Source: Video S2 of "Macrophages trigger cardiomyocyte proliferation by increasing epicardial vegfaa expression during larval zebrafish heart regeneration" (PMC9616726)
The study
The authors use a laser to injure the tip (apex) of the ventricle in living, anaesthetised zebrafish larvae 72 h after fertilisation, film the hearts, and test what macrophages do after the injury.

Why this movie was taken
It is part of the basic description of macrophages after cardiac injury. The larva is Tg(mpeg1:mCherry;tnfa:GFP): macrophages are magenta, and green reports expression of tnfa, used here as a marker of inflammatory macrophages; a cell with both signals looks pale or white. Not every green object need be a macrophage. Single panel, light-sheet imaging synchronised to the heartbeat, so the beating heart is captured at a set phase and appears nearly still. In the first frame, labels mark the ventricle (outlined), the pericardium (line on the right) and the laser lesion (circle near the bottom of the ventricle). The printed clock runs from 0.5 to 8.7 h post injury (hpi); scans in the study were 3-5 min apart. Scale bar 50 µm.

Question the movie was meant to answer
Where are macrophages over the hours after injury, and does their tnfa signal change or stay the same?

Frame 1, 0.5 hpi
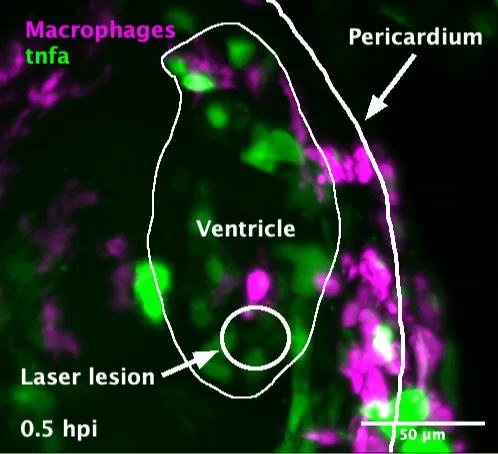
The larval ventricle is a thin muscular pump of cardiomyocytes lined by endocardium, beating within the fluid-filled pericardial cavity. Macrophages patrol such tissues, clearing debris and sensing damage. In other zebrafish wounds, dying cells release signals such as ATP and hydrogen peroxide that draw in neutrophils and macrophages, and some macrophages then switch on tnfa, an inflammatory cytokine gene. The laser has killed a small patch of apical myocardium, and the experiment asks which macrophages reach it and whether each one gains, keeps or loses tnfa expression.

At 0.5 hpi the response is only beginning. Most mpeg1-positive cells lie outside the ventricle, crowded along the pericardium beside the apex, with another group spanning the gap to the ventricular wall higher up. One rounded macrophage already sits at the lesion's border and another at the nearby ventricular edge; both lack obvious tnfa signal. Whether they arrived after injury or were resident cannot be told from one frame. A few cells in the pericardial cluster carry both reporters. Because GFP takes time to be made and mature, their tnfa expression probably began before the injury. The GFP-only bodies in and around the ventricle lack the macrophage marker, so they cannot be counted as inflammatory macrophages.

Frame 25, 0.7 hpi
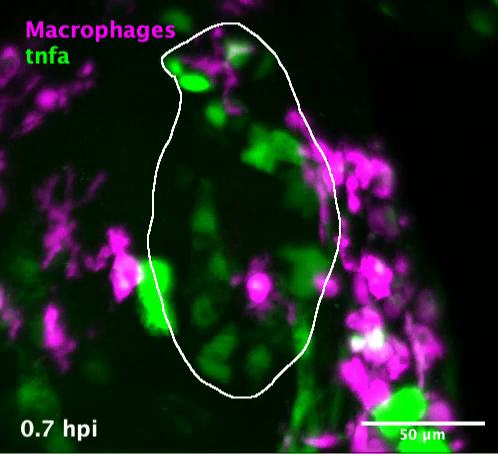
Macrophages are changing shape and probing their surroundings, but there is no clear influx into the wound yet. The cell at the lesion border has kept its position while its smooth outline has given way to short processes around a rounded body. This suggests protrusive sampling of nearby tissue, probably in response to damage signals, though shape alone cannot show that it is engulfing debris. Its neighbour at the ventricular edge remains rounded and in place. Higher up, mpeg1-positive cells extend further along the outer ventricular wall, while the pericardial cluster has rearranged without emptying toward the apex.

Neither macrophage near the lesion has clearly gained tnfa signal, as expected after only about 12 minutes. A double-positive cell persists in the pericardial cluster. The pale contact between a macrophage and the GFP-only body on the opposite flank may be simple overlap. mCherry looks brighter across much of the field, too broadly and quickly to indicate new expression; a focus or display change is likelier.

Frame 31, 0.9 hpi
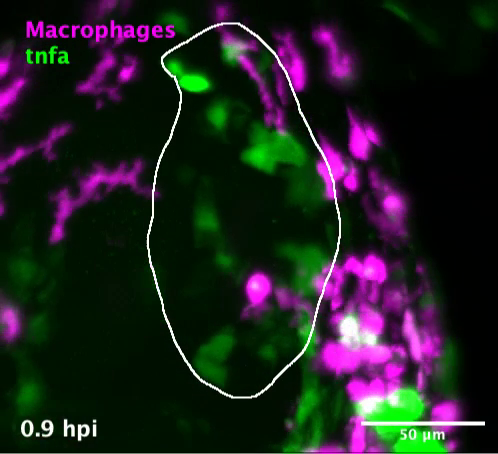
Macrophages are moving in several directions rather than converging on the lesion. The cells along the outer ventricular wall spread step by step toward the base, away from the injured apex, while a branched macrophage on the opposite side stretches arms until one reaches the ventricular outline. Beside the apex, pericardial macrophages, including the double-positive one, shift several micrometres toward the ventricle and close much of the gap. This probably mixes patrolling with early attraction to damage signals. The lesion-border macrophage stays put and rounds up again, keeping only short processes below, so its earlier probing was transient.

That cell still shows no tnfa signal, and the double-positive cell keeps its own, so there is no evidence of switching yet. On the opposite flank, the macrophage and its GFP-only neighbour vanish in a single step together with faint GFP bodies in the ventricle, which points to a change in sampled depth, not migration or death.

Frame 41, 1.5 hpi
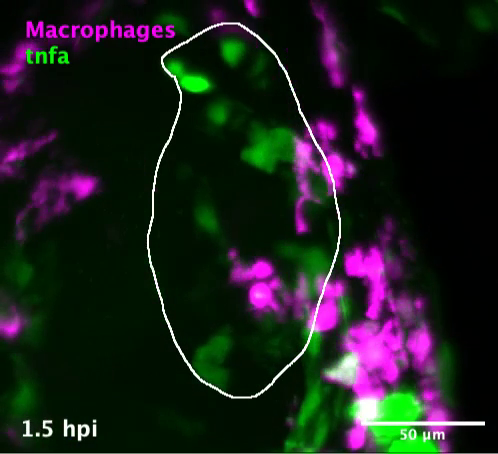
Recruitment to the injured ventricle is now visible. From about 1.0 hpi a rounded macrophage leaves the nearby pericardial cluster and lodges at the ventricular edge, just apexward of the macrophage that has sat there since 0.5 hpi. By 1.2 hpi an irregular macrophage appears next to the lesion-border cell, then compacts against it; its abrupt appearance suggests it came from another depth, so its route is unknown. Inside the outline, a long macrophage near the base draws in its trailing end and slides tens of micrometres along the wall toward mid-ventricle. This apexward movement probably follows damage signals, although patrolling could contribute, because another cell on the outer wall leaves in the opposite direction. On the opposite flank, the branched cell retracts its arms and loses contact with the ventricle.

The newcomers near the lesion show no clear tnfa signal. The double-positive macrophage keeps its GFP and shifts about 15 µm along the pericardial side, past the apex, changing from rounded to wedge-shaped, yet stays outside the ventricle. So early arrival does not require visible tnfa reporter expression. In other larval hearts, most macrophages recruited by 2 hpi came from the pericardial region (PMC7604347), which fits this short route.

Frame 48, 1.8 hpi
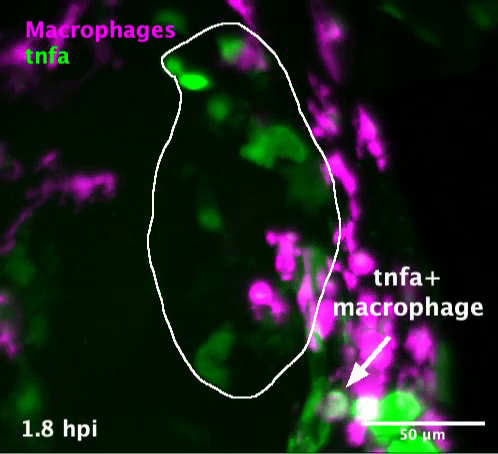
A wall macrophage now commits to the injured end of the ventricle. The long cell at mid-ventricle pushes a thin process toward the lesion-border group by 1.6 hpi. By 1.7 hpi its body has left its old position and another cell has joined the group, most simply the same macrophage arriving. Its rear travels about 40 µm in 10-15 minutes, a process-first advance that suggests chemotaxis. The group then loosens into a rounded cell, a T-shaped cell and a spindle along the ventricular edge, though crowding blurs identities. Behind them, another macrophage on the outer wall stretches apexward, perhaps following.

The arrivals remain tnfa-negative; pale patches at the edge coincide with a GFP-only strand, so overlap is likely. The macrophage that has sat at the ventricular edge since 0.5 hpi shows a faint GFP spot, too weak beside the GFP-only tissue to call a switch. The labelled tnfa-positive macrophage rounds up and moves about 10-15 µm farther past the apex on the pericardial side without entering the ventricle, so expressing tnfa does not by itself send a macrophage into the wound. Both its reporters dim together by 1.8 hpi, which fits a depth change better than tnfa being switched off.

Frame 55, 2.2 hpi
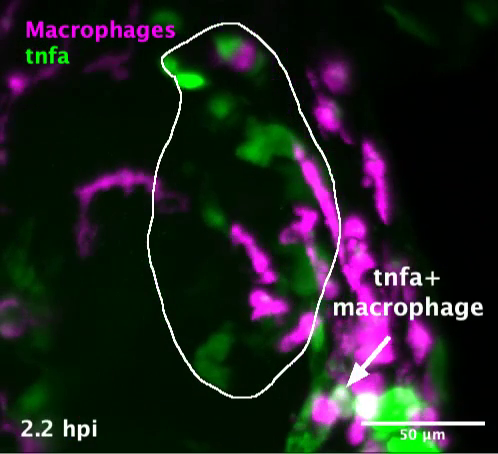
A second wave of macrophages is moving along the ventricle toward the injured end. By 1.9 hpi an elongated macrophage enters from the base; it slides along the ventricular margin as a narrow spindle, and by 2.2 hpi its tip has reached mid-ventricle, roughly 50 µm in under 20 minutes. Its rear follows, so the whole cell is migrating, probably guided by damage signals and the wall surface. The outer-wall macrophage suspected of following earlier also pulls up its tail and joins the crowd beside the lower ventricle.

The group near the lesion does not simply pack into the apex. A spindle extends inward from the edge, detaches and points toward mid-ventricle, which suggests local searching. On the opposite flank, the branched cell again reaches across the ventricular outline.

The spindle's pale rear overlaps a GFP-only body, so the new arrivals still lack clear tnfa signal. The labelled tnfa-positive macrophage stays outside the ventricle; its brief re-brightening supports a depth effect, not loss of tnfa expression, for the earlier dimming.

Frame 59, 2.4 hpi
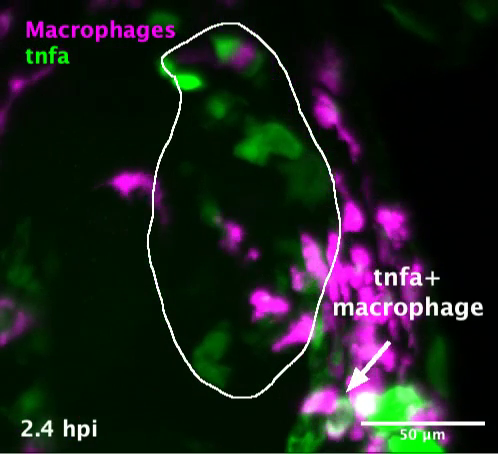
Macrophages from the second wave now complete their run and gather beside the lower ventricle. The spindle on the ventricular margin draws in its rear by roughly 35 µm in about 12 minutes and shortens as its front merges with the outer-edge crowd. A pericardial macrophage also shifts apexward and rounds up. This streaming and slowing probably reflects damage signals plus crowding, with the wall as a track.

Closer to the lesion, two macrophages hold position, one extending a tapered process inward, so some arrivals are being retained. The searching spindle compacts, then dims to a small body and a speck, more likely by leaving the sampled depth than by dying. On the opposite flank, the branched cell withdraws its far arms and gathers its body against the ventricular outline.

The labelled tnfa-positive macrophage keeps its GFP, now as a hollow ring, and shifts outside the ventricle. A wall macrophage is pale slightly beyond its GFP-only neighbour, so weak tnfa expression is possible but unproven.

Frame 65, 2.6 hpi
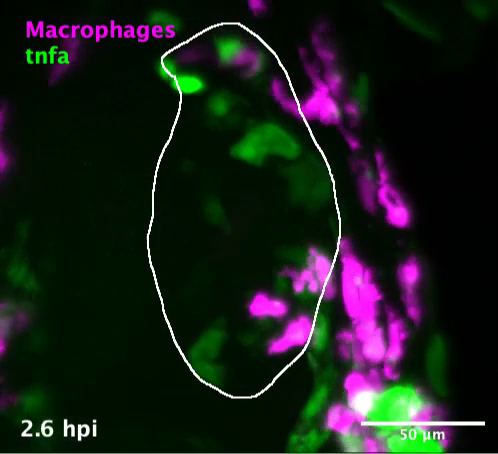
Macrophage recruitment is not one-way: while some cells stay near the injury, another goes back toward the base. A rounded macrophage just outside the mid-ventricular wall, probably the outer-wall cell that had joined the crowd by 2.0 hpi, first sends a tail baseward, then follows it along the wall in steps, about 45 µm in roughly 12 minutes, and meets another macrophage there. A process from this pair crosses the ventricular outline. The second-wave spindle inside the wall behaves differently, merging into the crowd at the lower ventricle, so neighbouring macrophages make opposite choices. Competing cues or patrolling could explain the reversal.

Retention is clearer near the lesion, where two macrophages barely move; the one farther from the edge appears to be the lesion-border cell present since 0.5 hpi. The wall macrophage above them extends a process, then withdraws it into a ruffled, lobed shape, probably surveying tissue. Outside, the crowd gathers into a compact column. The branched cell on the opposite flank reaches the ventricular outline, shrinks and fades, probably slipping to another depth.

The labelled tnfa-positive macrophage shifts toward the edge of view, still pale, while a double-positive neighbour keeps both signals. Pale signal in the wall macrophage still overlaps GFP-only tissue, so no tnfa switch is established.

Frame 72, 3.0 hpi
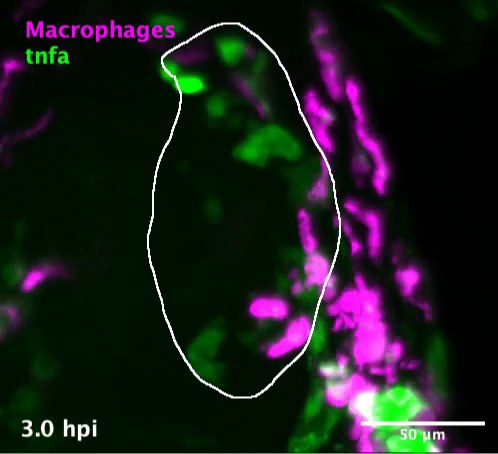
Recruitment resumes as macrophages stream apexward again, so the baseward reversal near mid-wall was temporary. The basal pair separates: the process that crossed into the ventricle loses its link to the outer cell. By 2.9 hpi the outer cell elongates apexward, and by 3.0 hpi a thin process follows the wall across the outline. Another macrophage enters from the base, and elongated cells fill the gap above the outer crowd. The wall and pericardium probably act as tracks, with damage signals biasing direction.

The wall macrophage above the lesion reaches the other way, extending a process about 20 µm baseward while its body stays anchored, probably searching or contacting incoming cells. Near the lesion, two macrophages remain in place without clear tnfa signal; one smooths into an oval, consistent with retention.

The small macrophage that has sat at the ventricular edge since 0.5 hpi now shows a distinct GFP spot beside the pale wall cell, stronger than its faint spot of 1.7-2.2 hpi, while nearby GFP-only tissue does not brighten. This suggests that tnfa is switching on in place. The wall cell's body is also pale but its process is not, so its own switch is unproven. A double-positive macrophage, possibly the labelled one returning, moves roughly 15-20 µm from the pericardial cluster toward the apex and becomes branched, still outside the ventricle.

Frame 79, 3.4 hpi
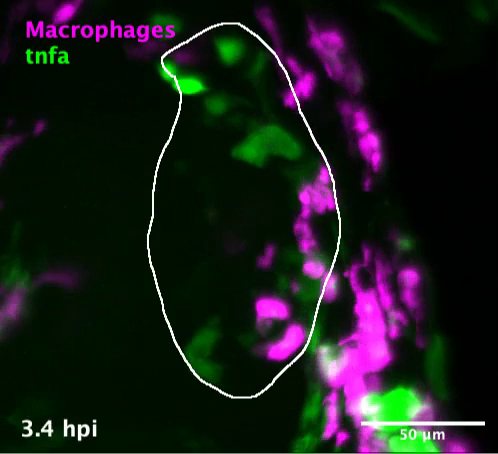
Two neighbouring macrophages at the ventricular wall now part company in their tnfa state. The wall macrophage gives up its anchorage: by 3.1 hpi its body follows the baseward process, leaving GFP-only tissue where the pale body sat, while the relocated cell shows no clear GFP. Overlap therefore explains its earlier pallor better than a tnfa switch. Its departure leaves the small edge macrophage exposed, and this cell carries GFP on the outer side, away from the GFP-only tissue. Its GFP relative to mCherry is about twice that of the first hour and holds steady to 3.4 hpi, so tnfa expression within the cell is the better reading there. In zebrafish tail wounds, recruited macrophages also first show tnfa reporter from about 3 h (PMC4521581).

The relocated wall cell links with the process coming from the base, then a rounded lobe reoccupies the old site from 3.2 hpi. By 3.4 hpi a beaded chain lines the wall, while a spindle separates toward the base: local, two-way surveying, with identities blurred by contact. Outside, the elongated macrophages slide apexward into the crowd by about 3.2 hpi. Near the lesion, the two retained macrophages hold position; the upper one curves into a cup facing a dim body between them, possibly debris, though engulfment is unproven. Neither gains clear tnfa signal. The double-positive macrophage rounds up, edges closer to the ventricle and keeps its GFP, but remains outside.

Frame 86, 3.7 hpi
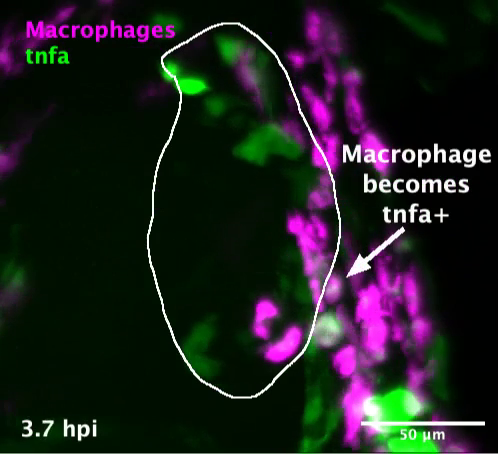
A macrophage at the ventricular edge is now marked by the authors as becoming tnfa-positive, and it is the small rounded cell that has sat there since 0.5 hpi. It was not recruited during filming; it stayed within a few micrometres of the same place while its tnfa reporter changed. Its GFP relative to mCherry was low in the first hour, rose from about 1.7 hpi, roughly doubled by 3.1 hpi and holds at that level now, so the label falls on a gradual switch already under way. GFP and mCherry occupy the same cell while the wall chain beside it rearranges, which fits expression within the cell better than overlap. Because GFP must be made and mature, tnfa transcription probably began in the first hours after injury, perhaps induced by damage signals near the wound.

The established double-positive macrophage moves about 12 µm baseward, touches the outline by 3.6 hpi, then rounds up against the ventricle, keeping its GFP. It arrives after the marked cell had already become pale, so contact with it cannot have started the switch. Thus two tnfa-expressing cells now sit at the injured heart's surface.

The two retained macrophages nearest the lesion remain without clear tnfa signal, the upper one narrowing into a curve, so activation is selective. Outside, the crowd loosens, while more macrophages extend along the wall from the base.

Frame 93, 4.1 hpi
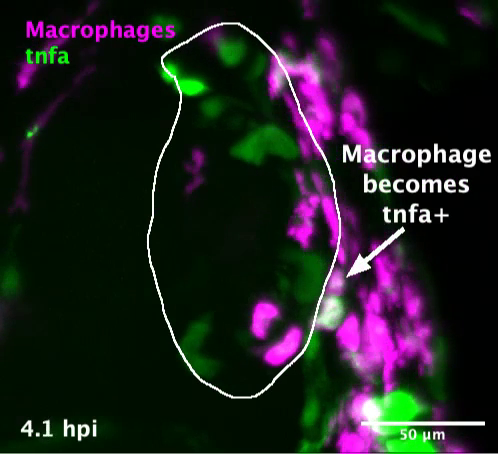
A third tnfa-positive macrophage becomes clear, this time near the base. A faint double-positive cell within the ventricular outline sharpens by 3.9 hpi, branches at about 4.0 hpi and arches across the outline to join macrophages on the outer wall, roughly 20 µm in all. Its GFP travels with its mCherry, so overlap with static GFP-only tissue is unlikely. It was already pale when faint, so it probably came into the sampled depth rather than switching on tnfa here. Reporter expression is therefore not confined to cells beside the lesion.

The marked macrophage holds its place and stays pale without clear further brightening. The established tnfa-positive cell moves about 8 µm baseward until the two touch, though a signalling exchange cannot be inferred.

The wall chain withdraws baseward, uncovering GFP-only tissue, while a small ruffled macrophage appears near the opposite ventricular wall. Near the lesion, the two retained macrophages remain without visible tnfa signal; the upper one fills out from its curved shape.

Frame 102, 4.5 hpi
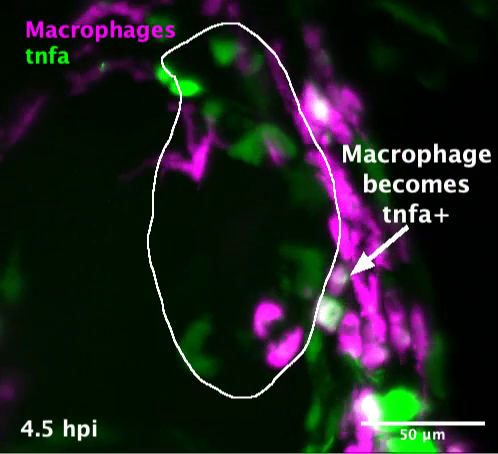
The basal tnfa-positive macrophage now travels along the outer wall toward the apex. Its arch pulls off the ventricular outline by 4.2 hpi, and the cell slides roughly 20 µm and compacts into a rounded body just outside the heart. GFP moves with it, confirming that the signal belongs to this cell. Its brighter look probably reflects cytoplasm gathering as it rounds up, so it need not mean stronger tnfa expression.

Neighbouring macrophages also regroup outside. The chain inside the outline shrinks, dims by 4.3 hpi and is gone by 4.5 hpi, while an almost continuous file forms along the outer surface. Some cells may have crossed outward, though loss from the sampled depth is equally possible.

On the opposite wall, the ruffled macrophage becomes a V-shaped cell and sends a thin arm about 15 µm beyond the outline, probably surveying. It is tnfa-negative, as are the two retained macrophages near the lesion, which reshape in place. The marked cell and its tnfa-positive neighbour hold position and keep their GFP.

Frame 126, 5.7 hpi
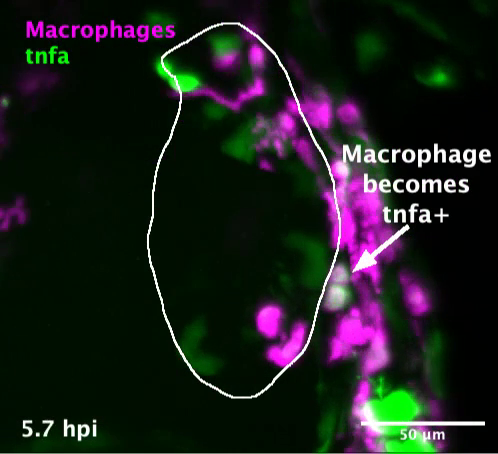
The marked macrophage continues its switch: its GFP rises relative to its mCherry, most clearly from about 5.5 hpi, while it stays against the ventricular surface. A change in depth would dim or brighten both reporters together, so continued tnfa-driven GFP accumulation fits better. Its tnfa-positive neighbour keeps its GFP, and by 5.7 hpi the two are pressed together.

The tnfa-positive macrophage from the base elongates along the outer wall and slides about 25 µm apexward, mostly between 4.9 and 5.3 hpi, then rounds up at mid-ventricle, still double-positive. So tnfa expression persists during migration.

Other macrophages survey. The V-shaped cell leaves the opposite wall and crawls more than 50 µm away, while near the base another stretches a thin process across the ventricle by 5.7 hpi. The two retained macrophages near the lesion remain tnfa-negative, the upper one rounding up. Two blurred mpeg1-positive bodies appear at the opposite side of the apex only around 5.5 hpi, too briefly to count as recruitment.

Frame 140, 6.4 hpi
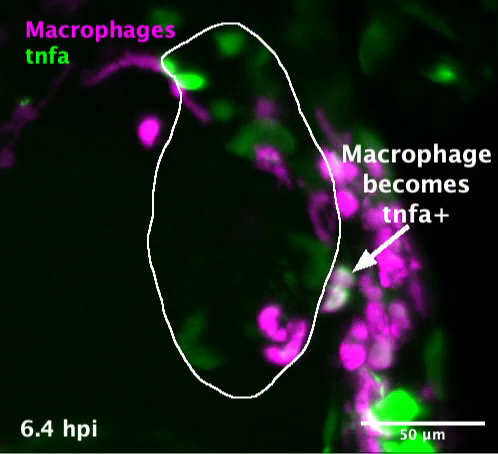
Macrophages that express tnfa stay at the heart surface while most tnfa-negative cells keep moving. The marked macrophage and its neighbour remain pressed together against the ventricle, both double-positive, so reporter expression is sustained with no obvious further rise. The tnfa-positive macrophage from the base slides about 15 µm apexward by 5.8 hpi, then drifts back by 6.4 hpi, which suggests local patrolling along the wall rather than steady attraction to the wound.

The macrophage stretched across the base shortens toward the opposite wall by 6.0 hpi; a long process extending away from the heart follows there, probably from the same cell. From 6.3 hpi a thin tnfa-negative cell spreads inside the mid-ventricular outline, while the outer file loosens and gathers farther out, toward the pericardium.

Near the lesion, the retained pair stays tnfa-negative. The upper cell hollows into a cup facing its partner and holds that shape, consistent with wrapping debris, though no engulfed material is visible.

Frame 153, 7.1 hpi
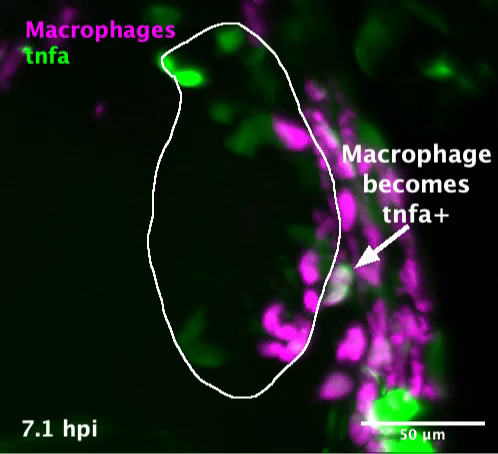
A fresh tnfa-negative macrophage settles beside the tnfa-expressing pair, so the injured end of the ventricle is still being supplied. A rounded cell appears inside the outline by 6.5 hpi, shifts about 25 µm baseward along the wall, then turns back by 6.9 hpi and elongates against the wall opposite the marked macrophage. A smaller mpeg1-positive body fills the gap toward the lesion at 7.1 hpi. This reversal suggests a local search before lodging, without visible tnfa induction so far.

The marked pair keeps its place, and the marked cell's GFP edges up relative to its mCherry until the two reporters are about equally bright, close to its partner's balance. So its tnfa reporter is still accumulating more than three hours after it was marked. The tnfa-positive macrophage from the base drifts about 20 µm baseward by 6.9 hpi, supporting patrolling. Near the lesion, the upper retained macrophage opens its cup and the two spread into contact; neither gains tnfa signal, so debris wrapping remains unproven.

A rounded macrophage at the opposite wall moves from 6.9 hpi in successive steps across the basal ventricle to the outer wall by 7.1 hpi, more than 50 µm in about 12 minutes; its blur suggests it passes over or under the sampled layer. The branched basal cell withdraws and fades, probably leaving the sampled depth.

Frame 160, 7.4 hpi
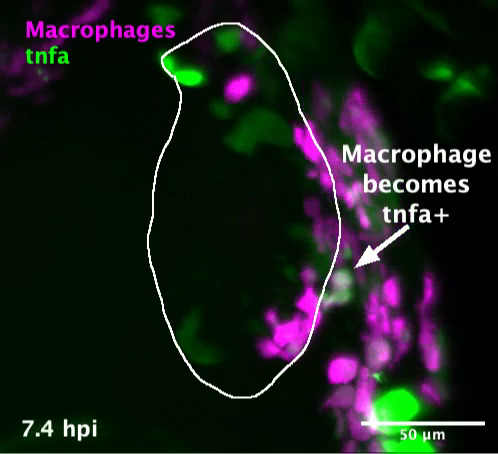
The fresh tnfa-negative macrophage now joins the cells at the lesion. At once it becomes continuous with the small body below, so the two may be parts of one stretched cell. By 7.4 hpi its upper end has drawn in and it touches the retained pair, making a cluster along the injured wall. This suggests local gathering around damage, but none gains clear tnfa signal.

The marked pair stays beside them, double-positive, so expression and retention continue. A rounded pericardial cell above the bright GFP-only tissue is also pale and holds its place while the crowd around it splits into files; weak tnfa expression is possible, though scattered light could contribute.

Supply from the base continues: an elongated macrophage glides about 50 µm along the wall in roughly 12 minutes. Another, appearing inside the basal ventricle, stretches toward the opposite wall, then rounds up and returns, probably surveying. The basal tnfa-positive cell compacts baseward by 7.2 hpi; a pale cell at mid-wall soon after may be the same one returning.

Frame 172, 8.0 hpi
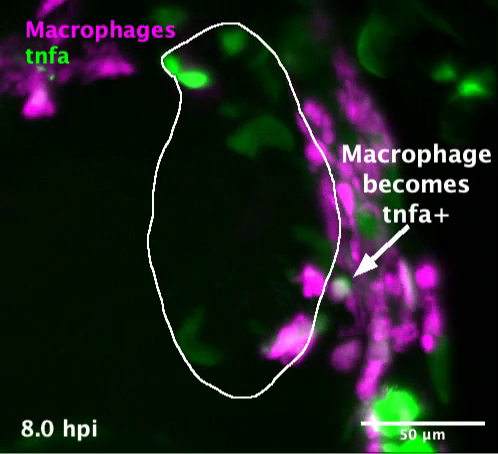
A tnfa-expressing macrophage now joins the cells at the lesion, the first seen to do so. The marked macrophage's partner pushes a process toward the lesion cluster by 7.6 hpi, stretches while still touching the marked cell, then releases it by 7.9 hpi and slides apexward along the wall, its rear moving roughly 15-20 µm. This process-first advance suggests attraction to damage or to the gathered cells. GFP travels with it, and by 8.0 hpi the cluster's upper part is pale, more simply explained by this cell merging or overlapping than by tnfa induction in the retained cells. The marked macrophage stays rounded and double-positive.

A tnfa-negative macrophage from outside the apex had already reached the cluster by 7.6 hpi, and its outline is then lost among the others. Conversely, the recent tnfa-negative arrival draws away and compacts opposite the marked cell, so retention is not permanent.

A pale spindle becomes clear in the pericardial file from about 7.6 hpi and keeps both signals; it may have come from another depth.

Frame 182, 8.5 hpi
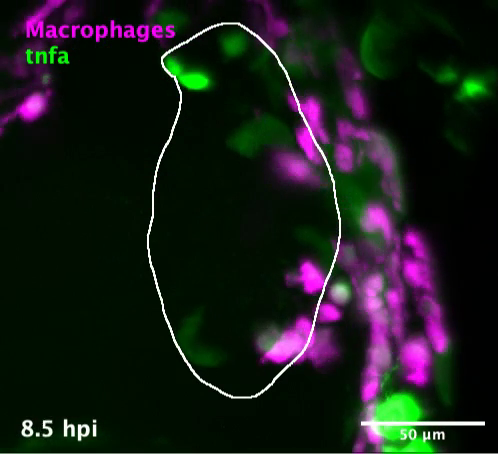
A tnfa-expressing macrophage now becomes distinct at the lesion. The upper pallor in the cluster shifts to its inner, wound-facing end by 8.2 hpi, and by 8.3 hpi a rounded body stands out there. It is dim in both reporters, but its GFP equals or slightly exceeds its mCherry, the same balance as the marked macrophage's former partner and quite unlike the mCherry-dominated retained cells. The simplest reading is that the partner has crept about 15 µm past the retained cells and rounded up deeper in the injured wall, where both signals look weaker. This supports the earlier merging explanation, although tnfa induction in a retained cell cannot be excluded because contact hides identities. Most of the neighbouring cells' area stays mCherry-dominated, so activation remains selective.

The cluster briefly stretches into a chain toward the marked macrophage, then breaks, leaving a small tnfa-negative cell beside it. A macrophage from outside the apex bridges the outline to the cluster by 8.4 hpi, so recruitment continues. The marked cell stays rounded and double-positive; the cell opposite only probes inward. Nearer the base, a blurred macrophage appears inside the ventricle, its route unclear.

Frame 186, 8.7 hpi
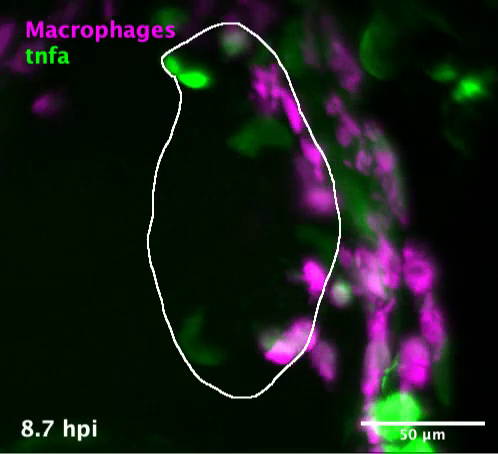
Macrophages are still redistributing as the movie ends, while tnfa expression remains confined to a minority. The blurred cell inside the ventricle stretches to the wall by 8.6 hpi, then rounds up there about 15 µm nearer the apex. Wall macrophages above it go the other way, thinning into spindles that extend toward the base, and one branches inward by 8.7 hpi. This two-way traffic fits surveying along the wall better than a simple gradient toward damage.

At the lesion, the small tnfa-negative cell beside the marked macrophage apparently rejoins the cluster, while a macrophage separates just outside, so gathering remains reversible. GFP persists at the cluster's inner end, though contacts blur its owner. The marked macrophage stays rounded and double-positive, supporting sustained rather than transient tnfa expression, roughly five hours after it was marked.

Pericardial cells slide apexward into a pale clump; overlap prevents assigning its GFP. A basal GFP-only body turns pale only at the end, possibly from a macrophage overlapping it.

